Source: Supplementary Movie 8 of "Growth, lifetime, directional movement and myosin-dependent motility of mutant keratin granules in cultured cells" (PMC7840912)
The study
The authors film cultured human MCF-7 cells (mammary adenocarcinoma-derived) that make a fluorescent mutant keratin 14, R125C, a mutation found in the blistering skin disease epidermolysis bullosa simplex. In these cells the mutant keratin forms spherical cytoplasmic granules. They use image analysis to measure the behaviour of single granules and test what non-muscle myosin II does in it.

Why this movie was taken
To view keratin granules and myosin together in one living cell. The cells stably express EYFP-K14R125C (green, mutant keratin) and were transiently transfected with mCherry-non-muscle myosin IIB (red). No drug treatment is stated for this movie. Single panel, two-colour overlay showing part of one cell. Confocal projection of 3 focal planes, total height 1.0 µm; 20 frames over 4 min 45 s, so about 15 s apart by the printed clock. Scale bar 5 µm.

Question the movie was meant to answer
How do the keratin granules and the myosin IIB signal each behave over time, and how, if at all, do the two relate in position and movement?

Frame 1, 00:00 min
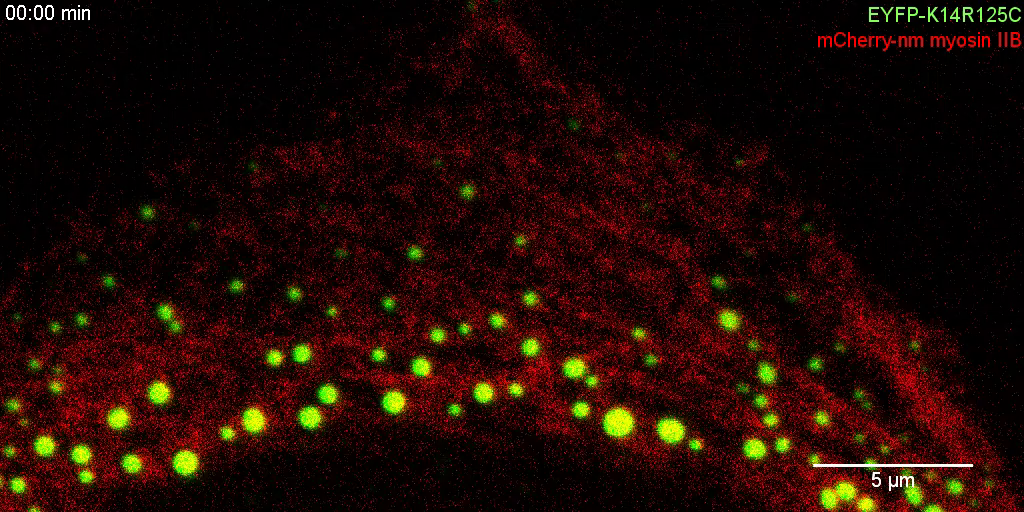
Keratins normally pair as type I and type II proteins and assemble into a filament network that toughens epithelial cells. The R125C change lies at the start of keratin 14's rod domain and disrupts elongation, so the mutant protein collects in round cytoplasmic granules instead of long filaments. Non-muscle myosin IIB forms small bipolar filaments that pull on actin, generating tension and helping drive actin flow. In other work on mutant keratins, granules arise near the cell edge, drift inward with actin, grow or fuse, and disassemble deeper inside. The movie can test whether granules travel with the myosin-bearing network.

At this moment the granules are graded by position: small, faint ones are scattered through the outer lamella, while those up to about 1 µm wide line the inner zone, bordering a myosin-poor area that is probably the nucleus. This fits growth during inward transport, but one frame cannot show motion. Myosin IIB forms a mottled meshwork through the lamella, with denser bands along one lateral margin and in the inner zone, probably on contractile actin bundles. Granules sit within this meshwork without obvious myosin shells; the apparent overlap in the large ones could be EYFP bleed-through rather than bound myosin.

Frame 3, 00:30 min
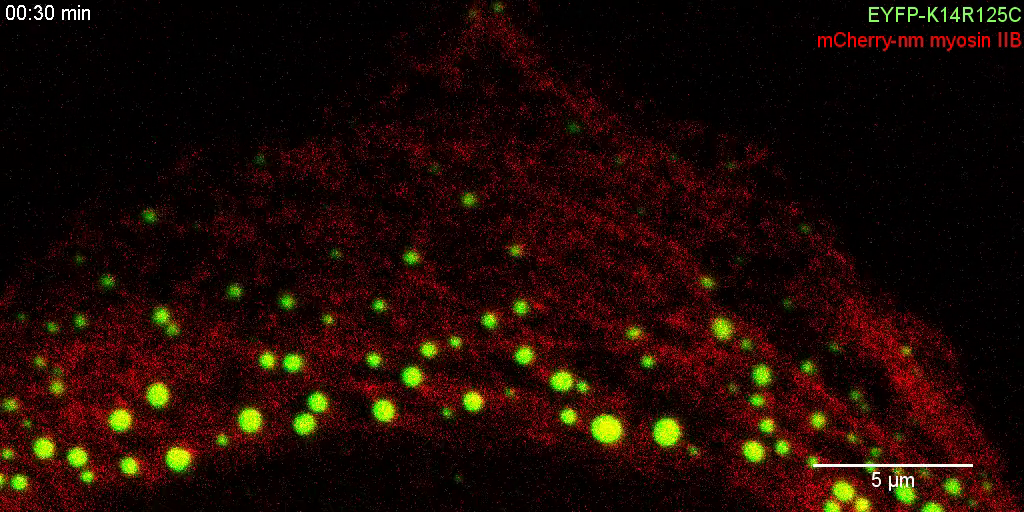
Granules across the central lamella are being carried inward together: neighbours keep their spacing while most shift about 0.2–0.5 µm in 30 s, roughly 0.65 µm/min, slanting sideways about as much as inward. Large and small granules move alike, which argues against free diffusion and fits passive transport by a flowing network. Granules in the inner zone at one flank barely move, so the flow is uneven across the cell.

The myosin IIB meshwork moves with them. Between granules, its mottled patches in the mid and inner part of the central lamella shift inward with the same sideways slant at about 0.7–0.9 µm/min, slightly faster than the granules. The two therefore share a flow in direction as well as in place, probably because both are coupled to actin, which is unlabelled. Myosin texture in the outermost lamella moves much less.

Two small granules at the inner edge fade progressively, while large neighbours persist. That fits loss of keratin subunits from small granules, although slipping out of the 1 µm optical section could look similar. No fusion is evident, and myosin does not visibly concentrate around the fading granules.

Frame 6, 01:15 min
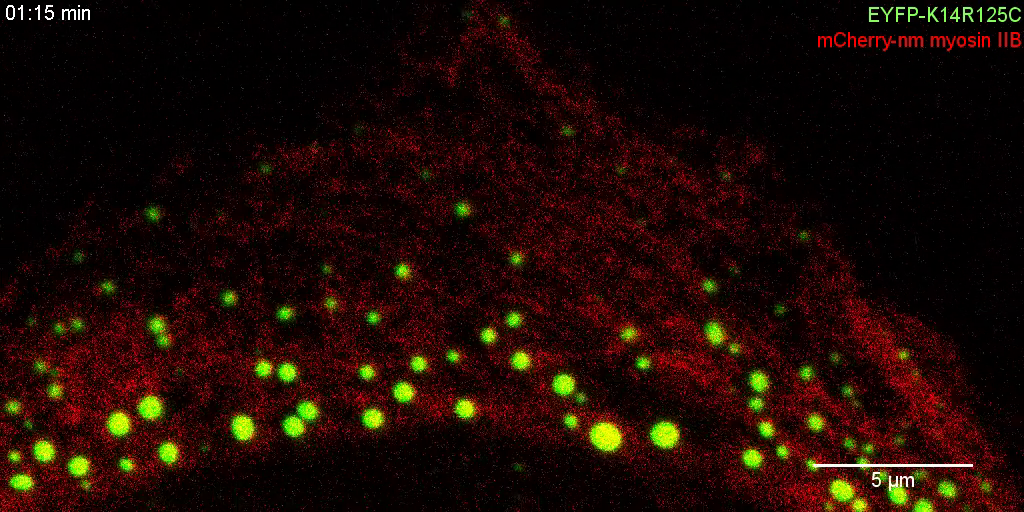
Mutant keratin granules keep flowing inward, and the flow slows as they reach the inner zone. Across the mid-lamella most shift about 0.4–0.5 µm in 45 s (~0.6 µm/min), whereas the largest granules beside the myosin-poor area move only about 0.1–0.3 µm. This gradient crowds granules: one pair at the inner margin has been in contact since about 00:45, but its members stay distinct.

Myosin IIB texture in the central lamella again travels the same way, inward with the same but weaker sideways slant, at about 0.65 µm/min. Granules thus lag slightly behind the network they ride with. One small mid-lamellar granule moves about 0.5 µm outward while its neighbours go inward, and a large inner granule slides sideways and slightly outward; they are probably poorly coupled to the flow or subject to other local forces.

In the outer and mid lamella nearly all the fainter granules brighten as they travel, so they are probably adding keratin. At the inner edge the opposite happens: several small granules fade, some almost to nothing, and the sideways-moving large granule shrinks from about 0.75 to 0.63 µm. Both fit subunit loss there, though drift out of the thin section remains possible. Myosin does not collect around converging or fading granules.

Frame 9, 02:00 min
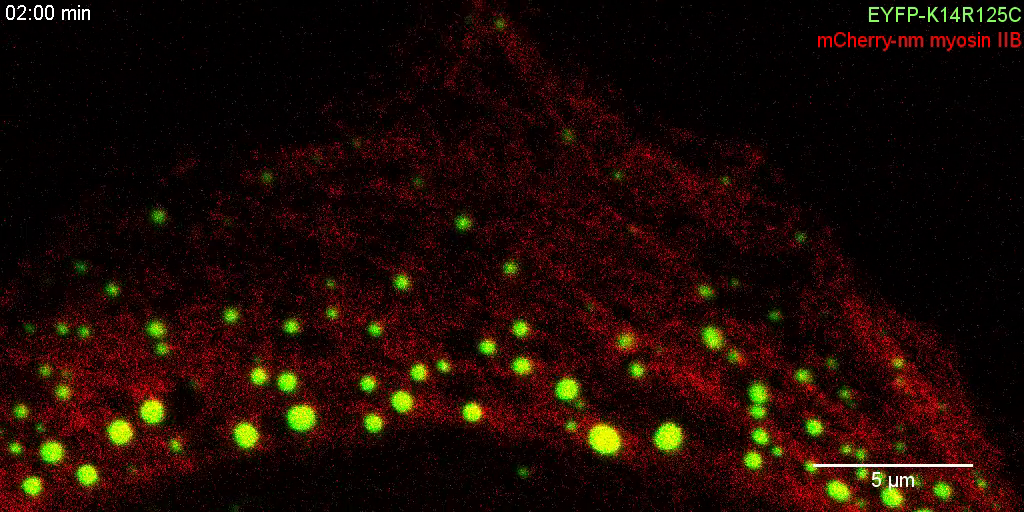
Two mutant keratin granules at the inner margin, the pair already touching, now coalesce. By 01:30 they overlap, by 01:45 they form one elongated body, and by 02:00 it has rounded into a sphere about 0.9 µm wide, up from roughly 0.7 µm each, about what pooling their volumes would give. Rounding within about 30 s suggests soft, liquid-like material whose subunits can rearrange, unlike a rigid filament bundle. Inward flow that slows near the inner zone probably brought them together.

Disassembly continues nearby. The granule sliding sideways and outward shrinks progressively to about half its width, and a smaller neighbour almost vanishes. Since large granules beside them stay bright, and granules farther out are still brightening, bleaching is unlikely, though drift out of focus could contribute.

Mid-lamellar granules move inward about 0.25–0.45 µm in 45 s, now almost straight. The myosin IIB texture among them has lost its sideways slant too and moves inward at about 0.5 µm/min, so granules and network change course together. Myosin around the fusing and shrinking granules stays within the range seen beside granules that do neither, so neither process appears to need local recruitment.

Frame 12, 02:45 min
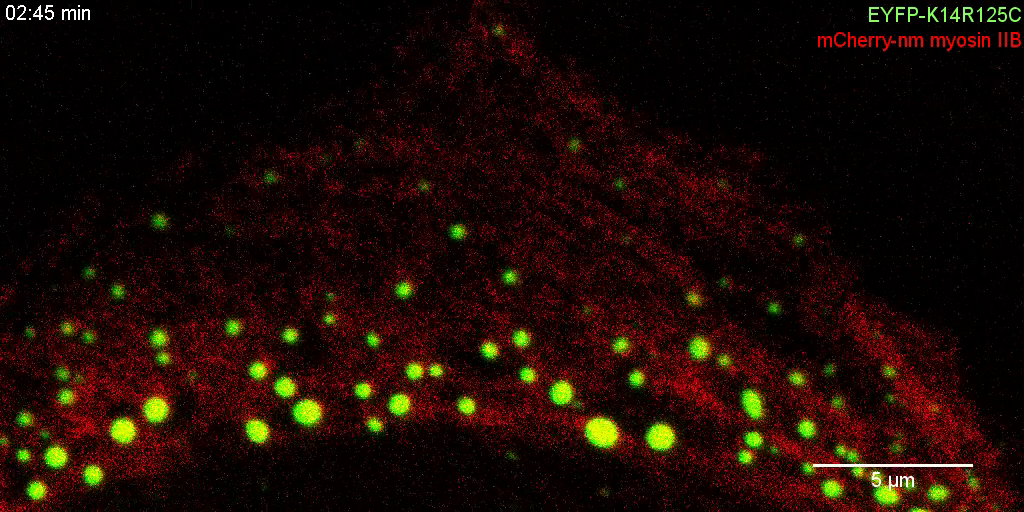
A second pair of mutant keratin granules joins, this time in the chain along one flank of the inner zone. Their borders overlap at 02:15 and they form one elongated body by 02:30. It is still about 0.95 by 0.57 µm at 02:45, so it rounds more slowly than the earlier pair, probably because its material is stiffer or surrounding forces hold it stretched.

The whole flow is weaker in this interval. Central lamellar granules advance only about 0.15–0.35 µm in 45 s, and several large ones beside the myosin-poor area slip sideways or about 0.2 µm outward. The myosin IIB texture slows with position as well: about 0.5 µm/min in the mid-lamella but only about 0.2 µm/min next to that area. The shared inward flow thus fades out there, where small movements can push neighbours together.

Loss continues in the inner zone: small inner granules fade out, and a few medium ones shrink while large neighbours persist, consistent with subunit release or drift out of focus. Farther out, most faint granules still brighten, and new faint ones become visible in the outer lamella, as if granules keep forming there. A myosin IIB band lies near the joining pair, but myosin does not accumulate around it.

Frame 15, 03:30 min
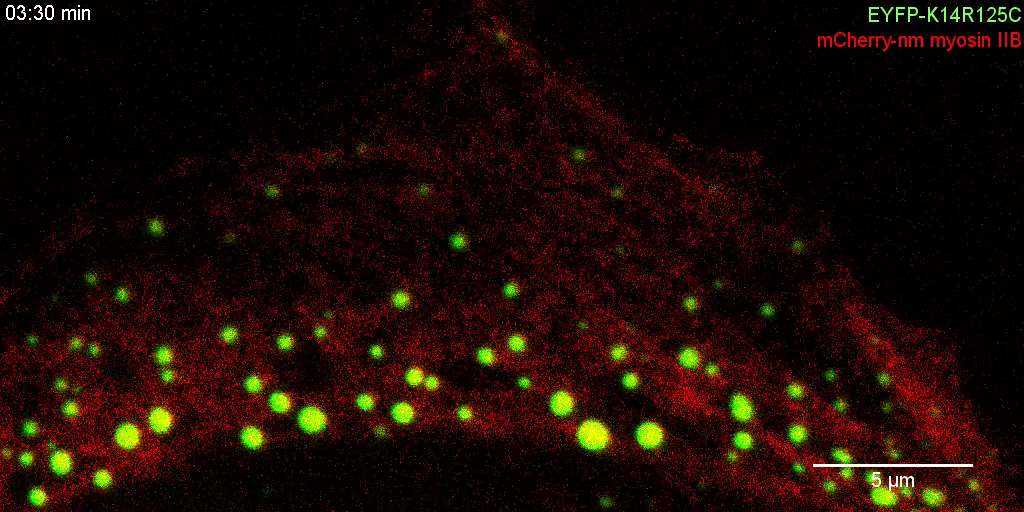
The mutant keratin system keeps delivering granules inward while losing some at the inner zone. Lamellar granules advance about 0.2–0.5 µm in 45 s, with the mid-lamella again faster than the outer part, and the central myosin IIB texture moves the same way at about 0.6 µm/min. The two largest granules slide sideways together by about 0.3 µm, keeping their spacing, as if carried by one patch of cytoplasm or cytoskeleton.

The pair that joined earlier is now shorter and broader, though still oval, so it relaxes over a minute or more. A third merger occurs at the lateral flank: two small granules that had lain in contact since about 02:45 become one oval body between 03:15 and 03:30. Contact thus comes well before fusion.

Disassembly clearly includes medium granules: on the joined pair's flank, one shrinks stepwise to roughly half its width almost in place, and another at the inner margin nearly disappears. Adjacent large ones persist, which favours subunit release over bleaching; leaving focus remains possible.

Myosin IIB signal has kept its level in the inner zone, but it has weakened by about a tenth in the outer lamella and about a fifth in the lateral band. Bleaching plus inward redistribution could explain this. No granule acquires a myosin shell.

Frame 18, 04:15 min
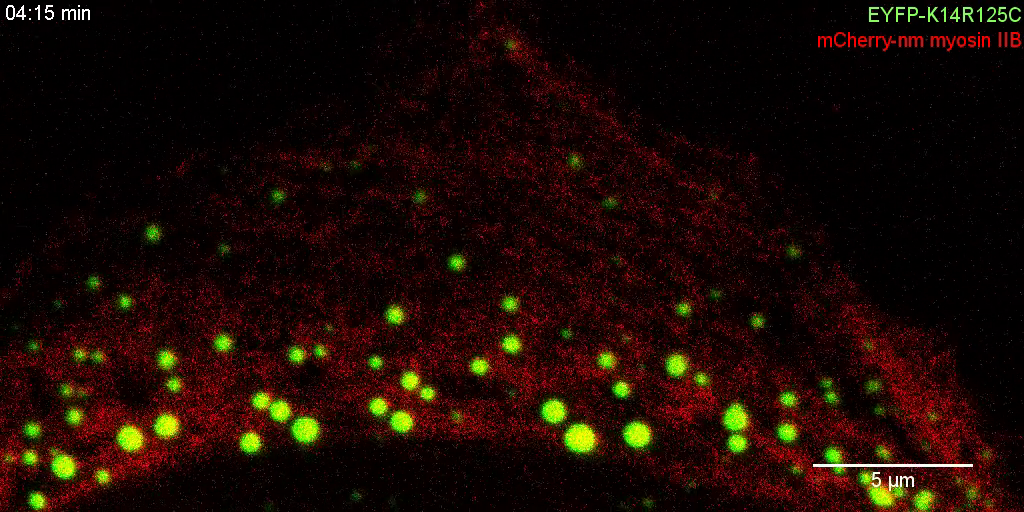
Inward flow of the mutant keratin granules continues unevenly, and this keeps pushing neighbours together. One mid-lamellar granule advances about 0.7 µm in 45 s, most outer ones only about 0.2–0.4 µm. The largest granules again slide sideways together by about 0.4 µm with unchanged spacing, while granules on the opposite flank slant the other way, so the flow probably converges between the flanks. In the central lamella the myosin IIB texture moves inward alongside the granules, at about 0.5–0.6 µm/min against their 0.4–0.5.

As faster granules catch slower ones, one moves about 0.6 µm until it touches a slower neighbour, and the still-oval joined granule closes onto the granule just inside it. Neither pair fuses here, but at the lateral flank two faint granules merge by 04:00 into one elongated body, and the small pair that joined at 03:30 rounds up by 04:15. Contact therefore leads to merging at some sites and not, or not yet, at others.

Two granules in the inner zone dim stepwise almost to nothing, and a third shrinks. Large neighbours stay bright, again favouring subunit release, with focus drift possible. Myosin does not visibly gather at contacts or fading granules.

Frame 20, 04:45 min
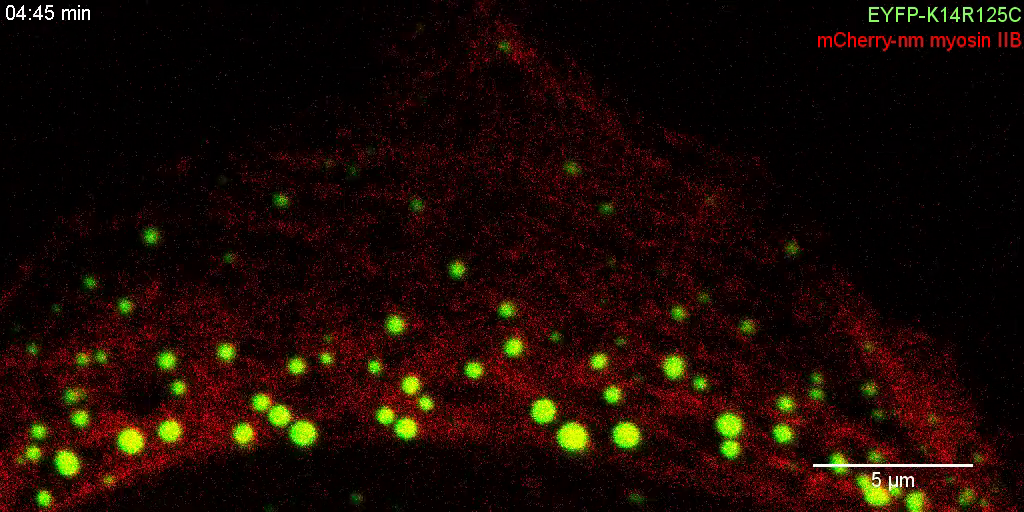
The joined mutant keratin granule on the flank of the inner zone finishes rounding: its pear-shaped outline smooths into a near-sphere by 04:45, roughly two minutes after its two parents formed one body. The material therefore still flows, but more slowly than in the first fusion. Its inner neighbour stays pressed against it without merging, and other inner granules crowd into contact yet remain separate, so merging is probably limited by something beyond being brought together. At the lateral flank, by contrast, the small granule formed by merging at 03:30 closes up with yet another neighbour into one elongated outline.

Mid-lamellar granules move up to about 0.35 µm inward in 30 s, while several of the largest inner granules slide sideways by about 0.2–0.35 µm. A small granule near the inner margin on the opposite flank, much larger earlier, dims stepwise beside bright large ones, again fitting subunit loss or focus drift.

The central myosin IIB texture is still moving inward at roughly 0.5 µm/min, in the granules' direction, without gathering at rounding, touching or fading granules. The movie thus shows granules and myosin carried in one shared flow, which fits actomyosin-driven transport but does not by itself prove that myosin provides the force.

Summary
Keratin 14 R125C cannot elongate into normal filaments and collects in granules, which this cell moves, enlarges, merges and dissolves. Small, faint granules occupy the outer lamella and larger ones border the probable nucleus (00:00). From 00:00 to 04:45, mid-lamellar granules travel about 1.5–2.7 µm inward (~0.3–0.55 µm/min) and outer ones about 0.7–1.7 µm; the two largest inner granules slide sideways about 1.5 µm. Granules grow on the way: of 44 that start outside the inner zone and can be followed to the end, 40 brighten by more than a fifth and none dims. New faint granules appear in the outer lamella.

Slowing near the inner zone crowds granules. One pair touches from about 00:45 and is a single sphere by 02:00; another joins at about 02:30 and rounds by 04:45; two smaller pairs merge at the lateral flank at about 03:30 and 04:00. Other touching granules stay separate. Loss is concentrated in the inner zone, where even granules initially 0.6–0.8 µm wide shrink and vanish. Myosin IIB forms a meshwork that itself flows inward through the central lamella at about 0.5–0.7 µm/min. Its signal falls by about a fifth in the lamella and a quarter in the lateral band but holds in the inner zone, so bleaching is probably offset there by arriving myosin.

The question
The movie answers this largely. Keratin granules drift inward while growing, then slow, fuse or dissolve (compare 00:00, 01:15, 02:45 and 04:45). Myosin IIB keeps its overall pattern, but its fine texture moves.

In position, granules travel through the myosin-bearing lamella and gather along its inner zone, with no shell and no recruitment at fusing or shrinking granules; overlap in large ones is probably bleed-through. In movement, granules and the myosin between them go the same way in the central lamella, typically within about 10–25° of each other. Both slant sideways until about 01:15 and then straighten. Granules move at about three quarters of myosin's speed. The match is poorer in the outermost lamella and along the oblique bundles on one flank, where most myosin texture moves only about 0.1–0.25 µm/min, slower than the granules.

Shared flow does not show which component drives it. Actin is unlabelled here; in other K14-mutant cells, disrupting actin nearly halts inward granule movement [PMC7177522], and myosin filaments flow centripetally in fibroblasts too [PMC8121067]. The legend of a companion movie reports granule tracks 24.6% slower under a myosin II inhibitor, so myosin II probably contributes without being the only force.

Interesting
Growth and loss are separated in space. Granules enlarge in the lamella and shrink at the inner zone, while size at a given place stays roughly steady, which argues against a simple focus change or bleaching. The lamella may be rich in soluble keratin, and local phosphorylation or chaperones may release subunits inside. Confidence is high for the pattern, low for the cause; full-depth stacks and photoconverted keratin would test it.

Contact does not ensure fusion. At least four pairs merge, some after a minute or less of contact, yet several remain in contact unmerged at 04:45. Granules may differ in stiffness or surface, or be separated in depth. Confidence is high for the fusions, low for the cause; FRAP within granules and faster volumetric imaging would help.

Granules lag behind myosin. They may be loosely coupled to the flowing network or dragged by slower structures. Confidence is moderate, because myosin motion is averaged over small regions; imaging actin, myosin and keratin together at shorter intervals, before and after myosin inhibition, would test this.

